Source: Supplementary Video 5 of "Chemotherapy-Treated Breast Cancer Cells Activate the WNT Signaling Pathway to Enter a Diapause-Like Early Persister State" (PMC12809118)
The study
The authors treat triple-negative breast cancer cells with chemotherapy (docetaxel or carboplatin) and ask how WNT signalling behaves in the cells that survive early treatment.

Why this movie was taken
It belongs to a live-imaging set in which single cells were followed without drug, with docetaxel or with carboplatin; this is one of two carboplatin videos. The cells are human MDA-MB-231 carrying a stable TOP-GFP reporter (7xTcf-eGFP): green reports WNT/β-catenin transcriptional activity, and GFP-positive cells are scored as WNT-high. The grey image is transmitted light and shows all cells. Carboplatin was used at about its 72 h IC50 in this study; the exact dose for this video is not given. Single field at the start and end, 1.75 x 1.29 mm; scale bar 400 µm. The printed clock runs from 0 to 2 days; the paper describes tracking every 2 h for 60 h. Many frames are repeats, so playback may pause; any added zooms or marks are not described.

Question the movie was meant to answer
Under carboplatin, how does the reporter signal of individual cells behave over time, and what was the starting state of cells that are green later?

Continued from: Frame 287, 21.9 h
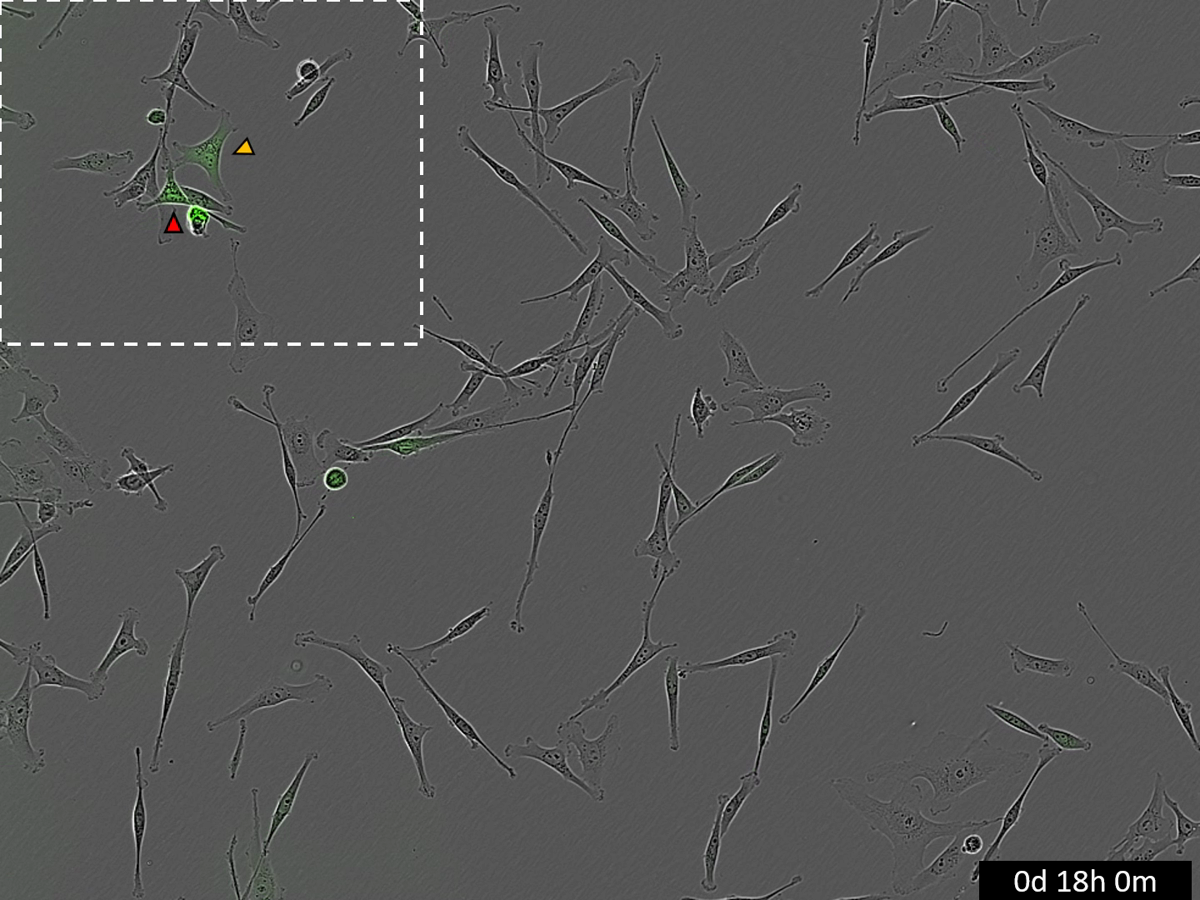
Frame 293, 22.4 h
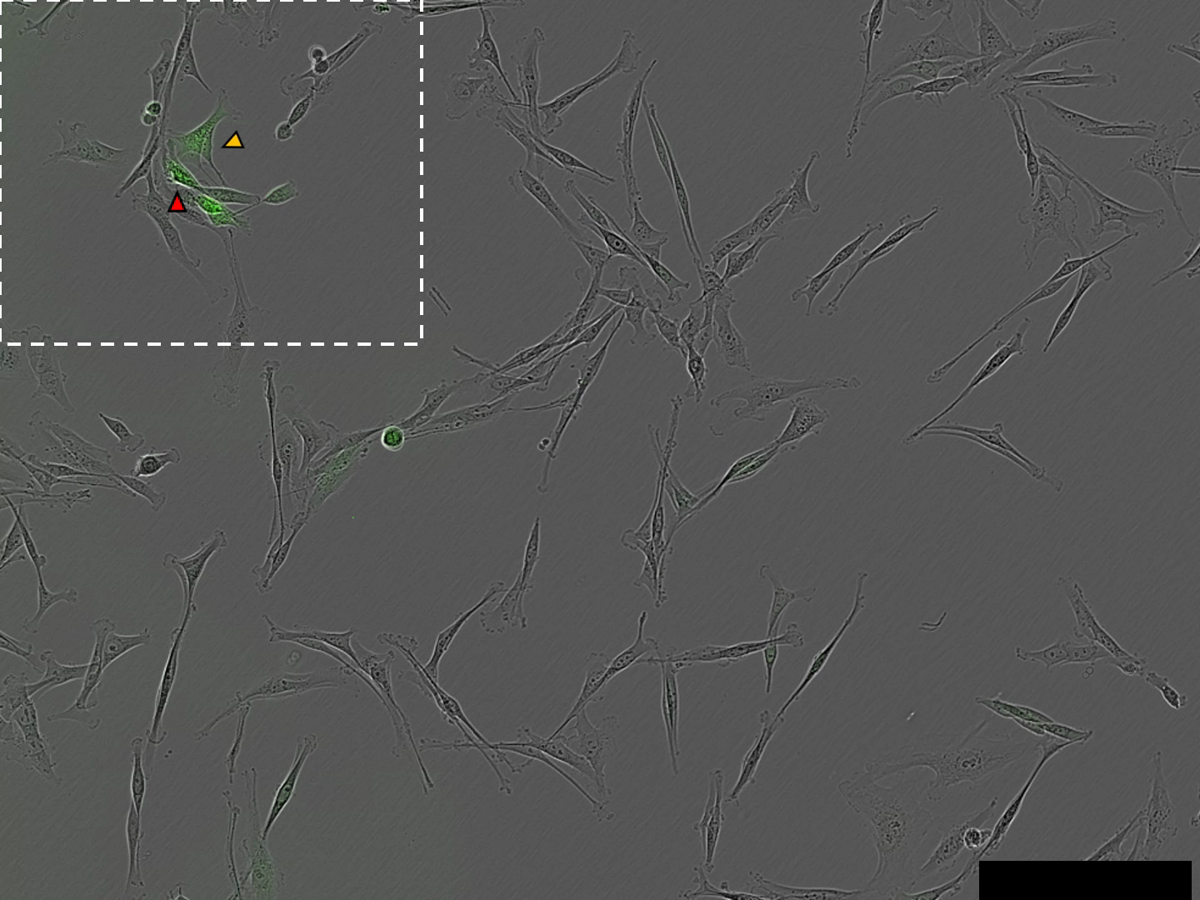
The positive cells are still able to round up, re-spread and probably divide under carboplatin. This view, with a blank clock, mixes two time points, about 20 and 22 h, so doubled outlines are not daughters. What is the same in both is informative. The cell that was a bright sphere at 18 h has flattened into a broad, dimmer positive patch in the same place, with more than one nucleus apparent, which fits mitosis of a WNT-reporter-positive cell sharing its GFP between daughters. Its elongated positive neighbour has rounded up in turn, so this is an exchange between two cells, not one sphere moving.

The compact bright migrant beside the first marked cell has also spread out, so its rounding was reversible. Both marked cells remain TOP-GFP positive and single. The weakly positive cell between them at 18 h leaves the cluster toward the open side and looks brighter and more compact. It is probably the migrant's former companion, since it was already weakly positive, and compaction explains only part of a gain in total signal.

The long-rounded positive cell above them appears as two overlapping bodies only because the two time points are superimposed. It is one cell, still round, so arrest, detachment or death remains likelier than delayed division.

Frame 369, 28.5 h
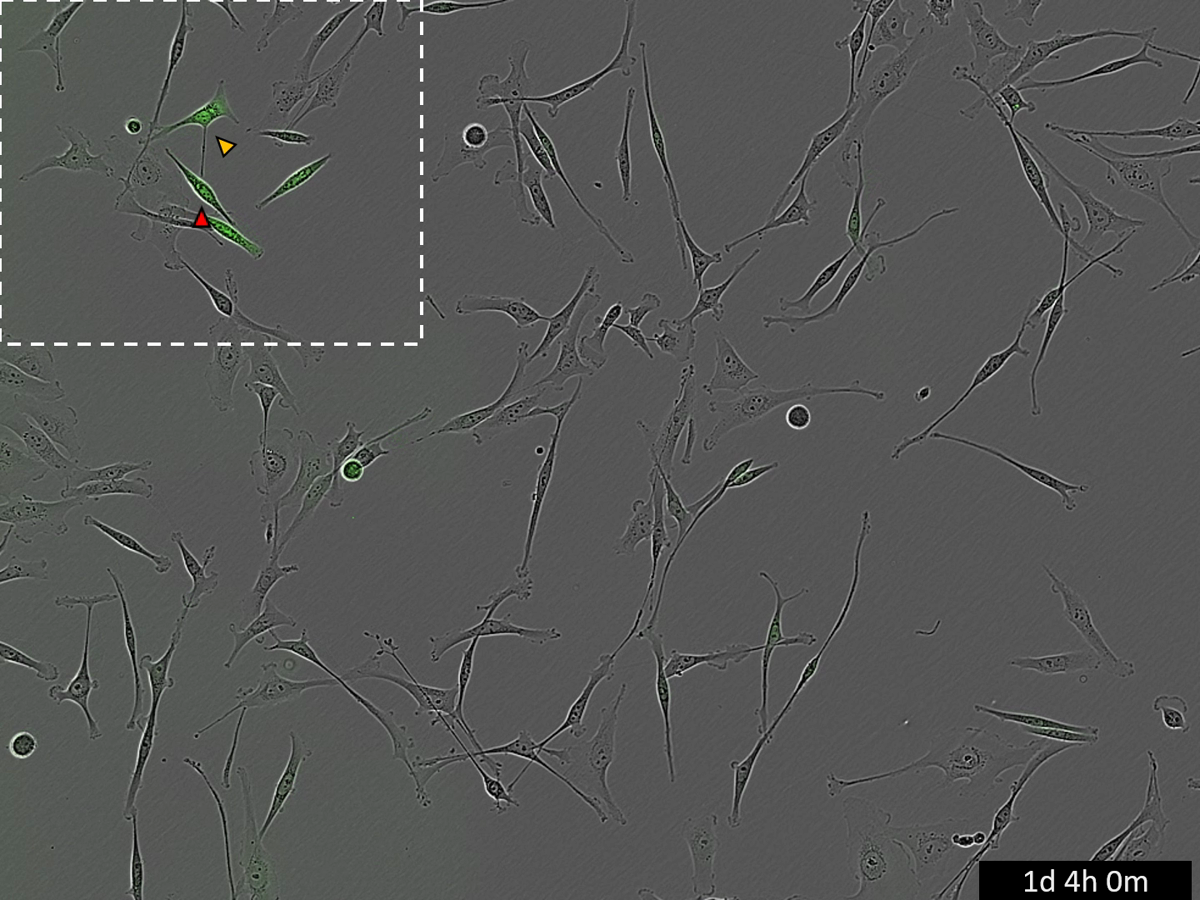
Carboplatin has not extinguished WNT reporter output or fully stopped division by 28 h, and some cells raise their output. The spindle pair that began below detection keeps its weak but clear TOP-GFP signal throughout this interval, so its rise was not a flicker. The flattened positive patch beside the sphere resolves into two weakly positive cells, probably daughters of the cell that was round at 18 h; reporter-positive cells can therefore still divide.

Both marked cells remain TOP-GFP positive, with no visible division. One stretches into a spindle; the other draws into a narrower body and looks brighter while its total signal stays level, so this gain is concentration of existing GFP. The positive cell beside them loses its thin connection to the cluster and crawls away as a clearly positive spindle.

Several GFP-negative cells round up. One near the centre, round at 26 h, is replaced by two small adjacent cells by 28 h, as after mitosis. Scattered death has begun: a cell round since about 16 h becomes a chain of beads by 24 h, and a small bleb cluster appears briefly in the outlined area. The positive sphere away from the pair has stayed round for about 8 h, and the one above the pair for about 16 h, both long for mitosis.

A spindle cell far from the pair shows weak GFP from about 26 h, but it could have migrated in.

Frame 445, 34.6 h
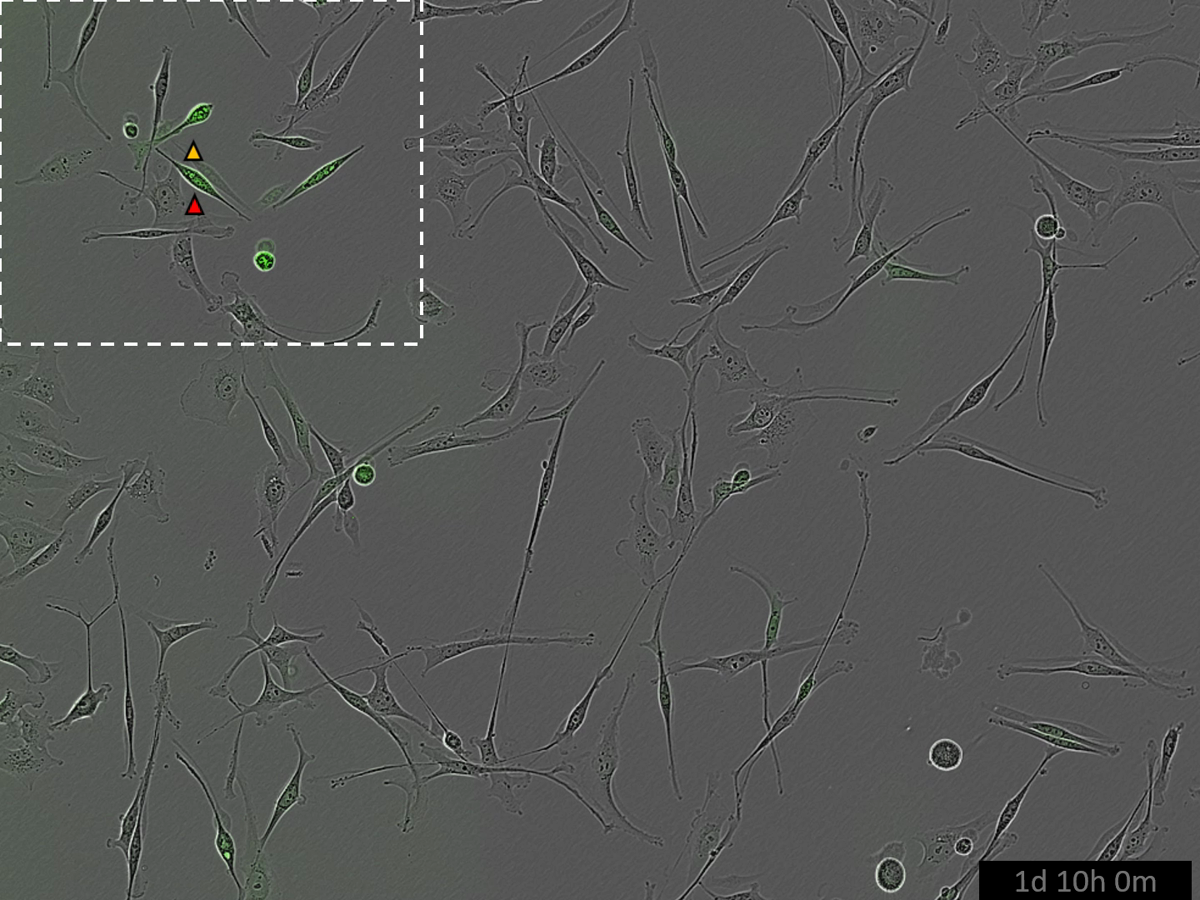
The population is still proliferating and keeping its WNT reporter output 34 h into carboplatin. Of three GFP-negative or near-background cells that were round at 28 h, two give way to small paired or adjoining cells by 30 h that then spread, so those probably completed mitosis. The third becomes a smaller dense sphere with debris and then a flat, granular cell, more like a failed division or early breakdown. Others round up by 34 h, so mitotic entry may be continuing, although dying cells can look the same.

Both marked cells remain TOP-GFP positive and undivided, with roughly level totals. One keeps its spindle shape; the other draws its triangular body into a compact teardrop, which would concentrate GFP without new transcription. The unmarked positive cell below them pulls free by 30 h, shortens by 32 h and is a bright sphere by 34 h. It may be entering mitosis or detaching, and no daughters are visible.

The two older positive spheres persist, at roughly 14 and 22 h, making normal mitosis increasingly unlikely. The spindle pair that began below detection strengthens further, now partly because one of the two rounds up. A faintly positive cell appears beside the outlined area by 30 h, but its starting state is untraceable, so it does not establish induction.

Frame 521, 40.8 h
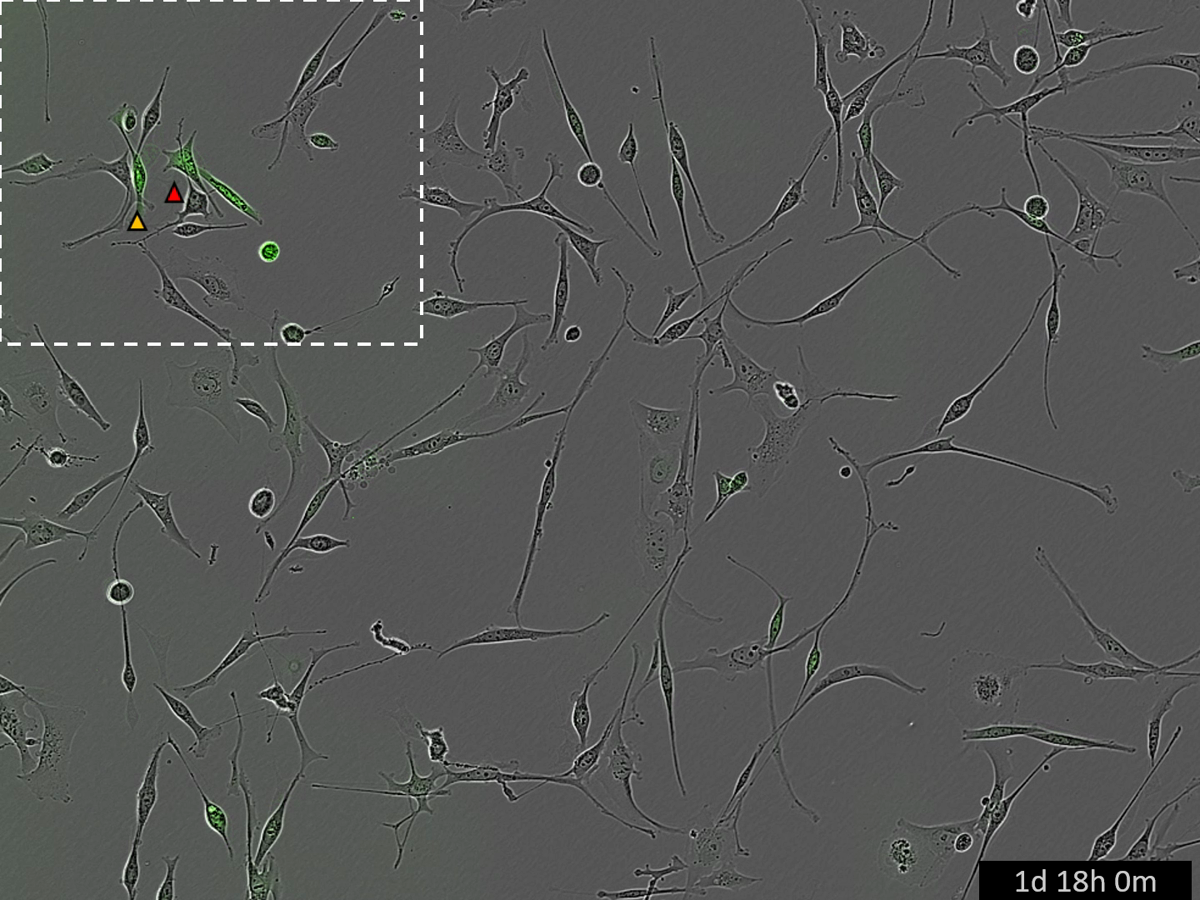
Cell death is now plain, and it includes WNT-high cells. The positive sphere away from the pair stays whole through 38 h, then breaks into GFP-containing blebs by 40 h and scattered, dimmer remnants by 42 h. After about 18 h of rounding, this probably is apoptosis following a failed mitosis or unrepaired carboplatin damage, and high reporter output did not protect it. A large rounded GFP-negative cell also crumbles between 34 and 36 h, so death is not confined to either state.

Both marked cells survive, remain TOP-GFP positive and show no division. One shortens, spreads, then becomes a slim spindle; the other is compact and bright at 38 h but spread again by 40 h, so that rounding was reversible. The unmarked positive spindle crawls back against it, enlarging the cluster by migration. The newer positive sphere stays round for 8 h, making ordinary mitosis unlikely. The spindle pair that began below detection stays positive, and both of its cells are still alive.

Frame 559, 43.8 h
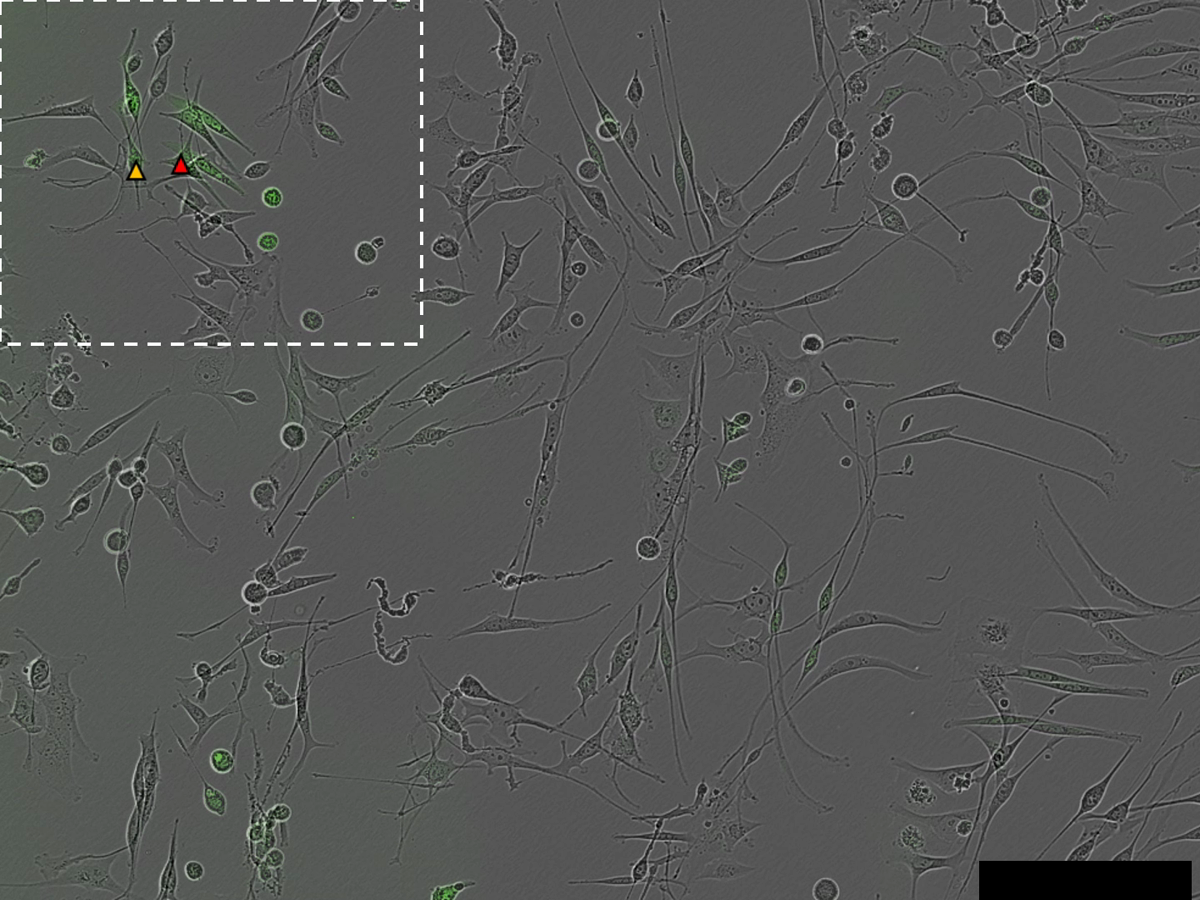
Death is spreading through cells of different reporter states 44 h into carboplatin. A GFP-negative spindle below the outlined area, intact at 42 h, is a cluster of blebs by 44 h, and a weakly positive spindle beside the marked group contracts into a bright, irregular body. Both fit apoptosis, probably execution triggered by unrepaired DNA damage, so low or intermediate WNT output does not predict survival either.

Both marked cells persist, still TOP-GFP positive and undivided, and the adjoining positive spindle draws closer. The positive sphere has now stayed round for about 10 h.

The latest view, with a blank clock, blends 44 h with a shifted later image, so the apparent pair of spheres is one cell seen twice, not division. A positive cell appearing at the lower edge probably entered view with that shift rather than switching on.

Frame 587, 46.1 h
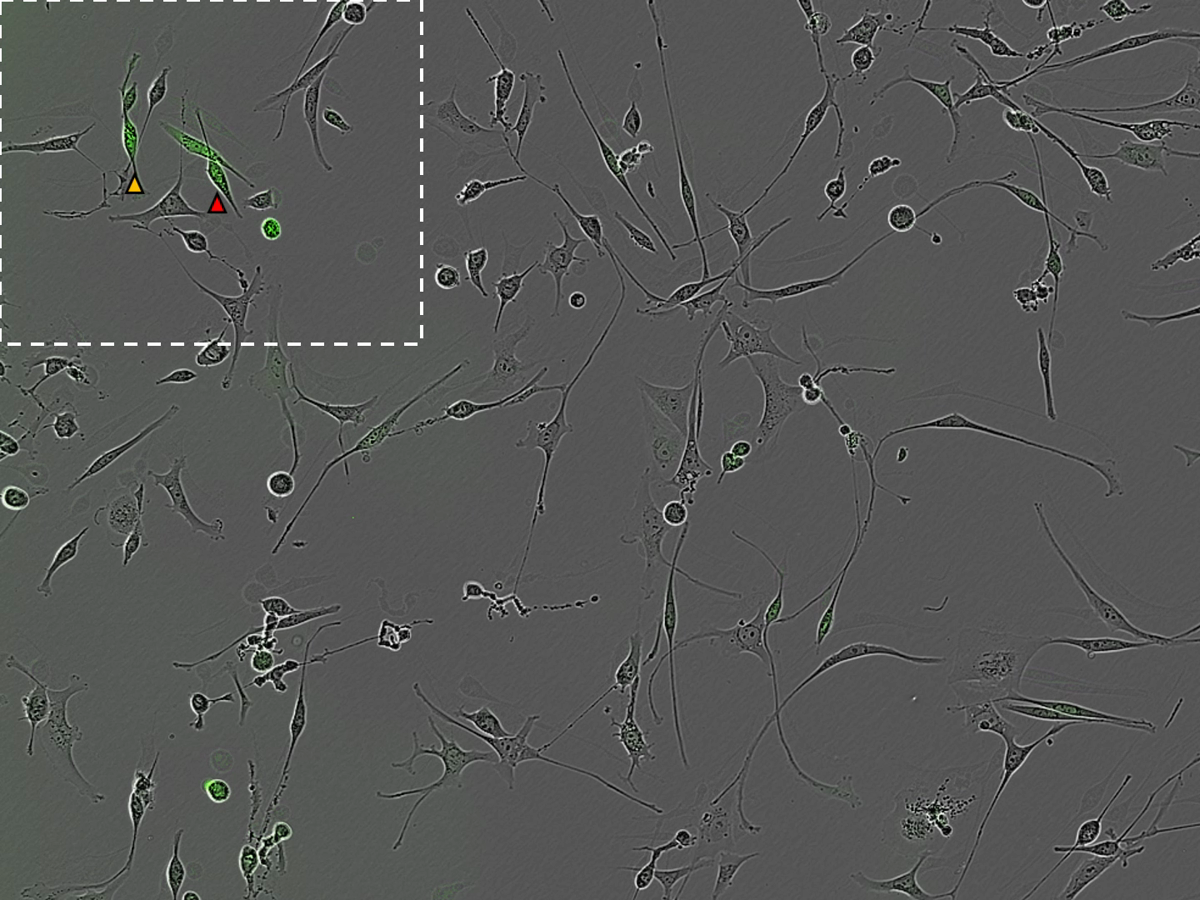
Carboplatin-treated cells are still dying while both marked WNT-high cells survive to about 48 h; the clock is blank after 46 h, and a faint trace of the 46 h image remains. Several GFP-negative cells reach late stages of breakdown. A granular, flattened cell disperses into scattered vesicles, and a thin, beaded spindle collapses into a string of blebs, consistent with apoptosis or secondary lysis after unrepaired damage. A negative sphere with a small bleb vanishes from the outlined area, probably by detaching. Another sphere gives way to two small bodies, either late division or fragmentation.

Both marked cells remain TOP-GFP positive and undivided. One stays slim; the other becomes a narrow spindle crossing its unmarked positive neighbour, its tip now further from its marked partner. Their brightness can reflect narrowing and retained eGFP, so renewed WNT activation is not required at this stage. The positive sphere beside them is single, intact and now round for about 14 h, arguing further against ordinary mitosis. No further cell is seen to switch on here, but the spindle pair that rose from below detection earlier is still positive, now compact.

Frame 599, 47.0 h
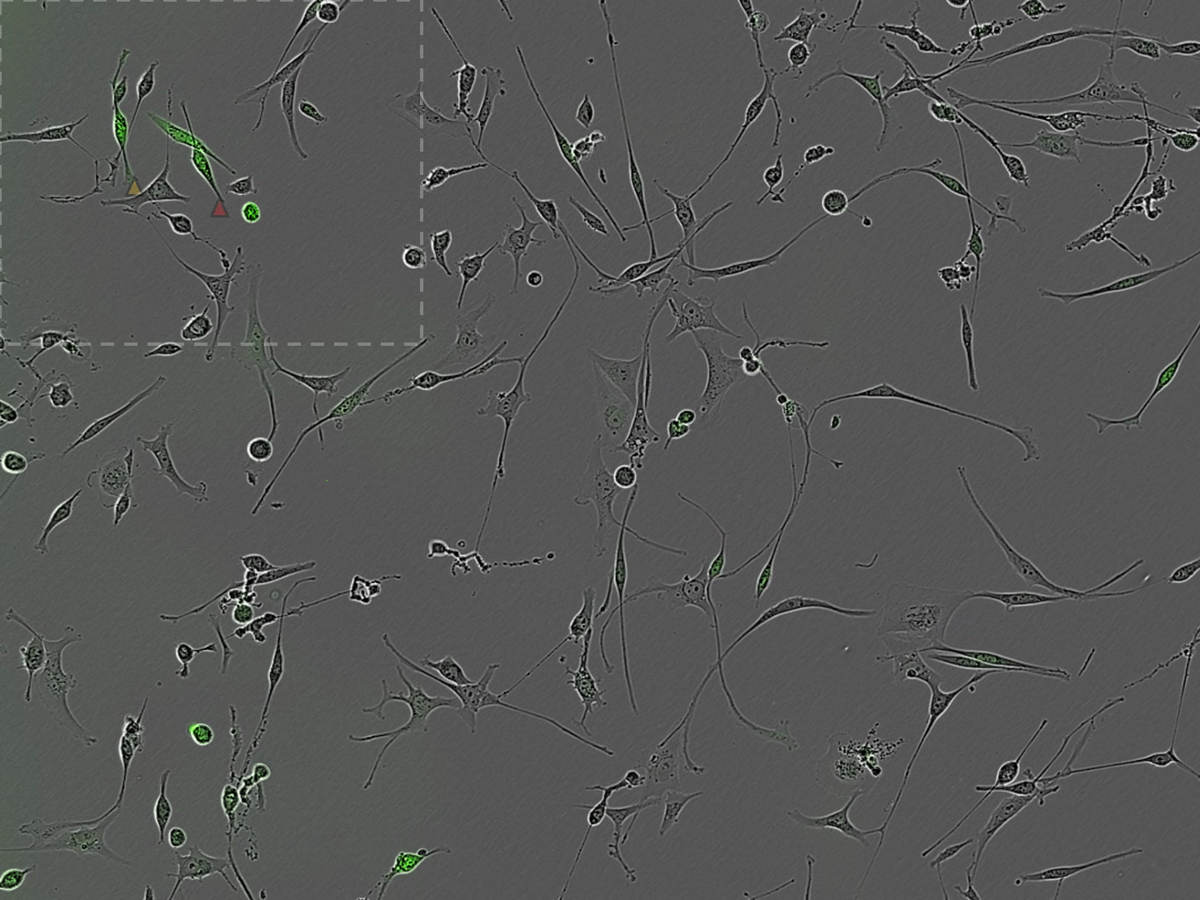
The cells have not changed: this is the same endpoint, about 48 h into carboplatin, held while the view zooms out. Every cell keeps its shape, contacts and TOP-GFP level, so no new death, division or reporter switching can be read. A positive spindle and a positive irregular cell enter at the margins only because more of the field is shown; their starting states were not followed, so they are not evidence of induction.

The endpoint still shows a mixed outcome. Both marked cells, WNT-high from the start, remain positive, attached and undivided, which fits persistence, though stable eGFP cannot prove that β-catenin is still active. Many spread survivors lack detectable GFP, while GFP is also present in rounded and fragmented bodies, so neither reporter state alone fixes fate here. A few survivors are broad and flattened, perhaps from arrest or failed division after DNA damage, but DNA content and cell-cycle state are not visible.

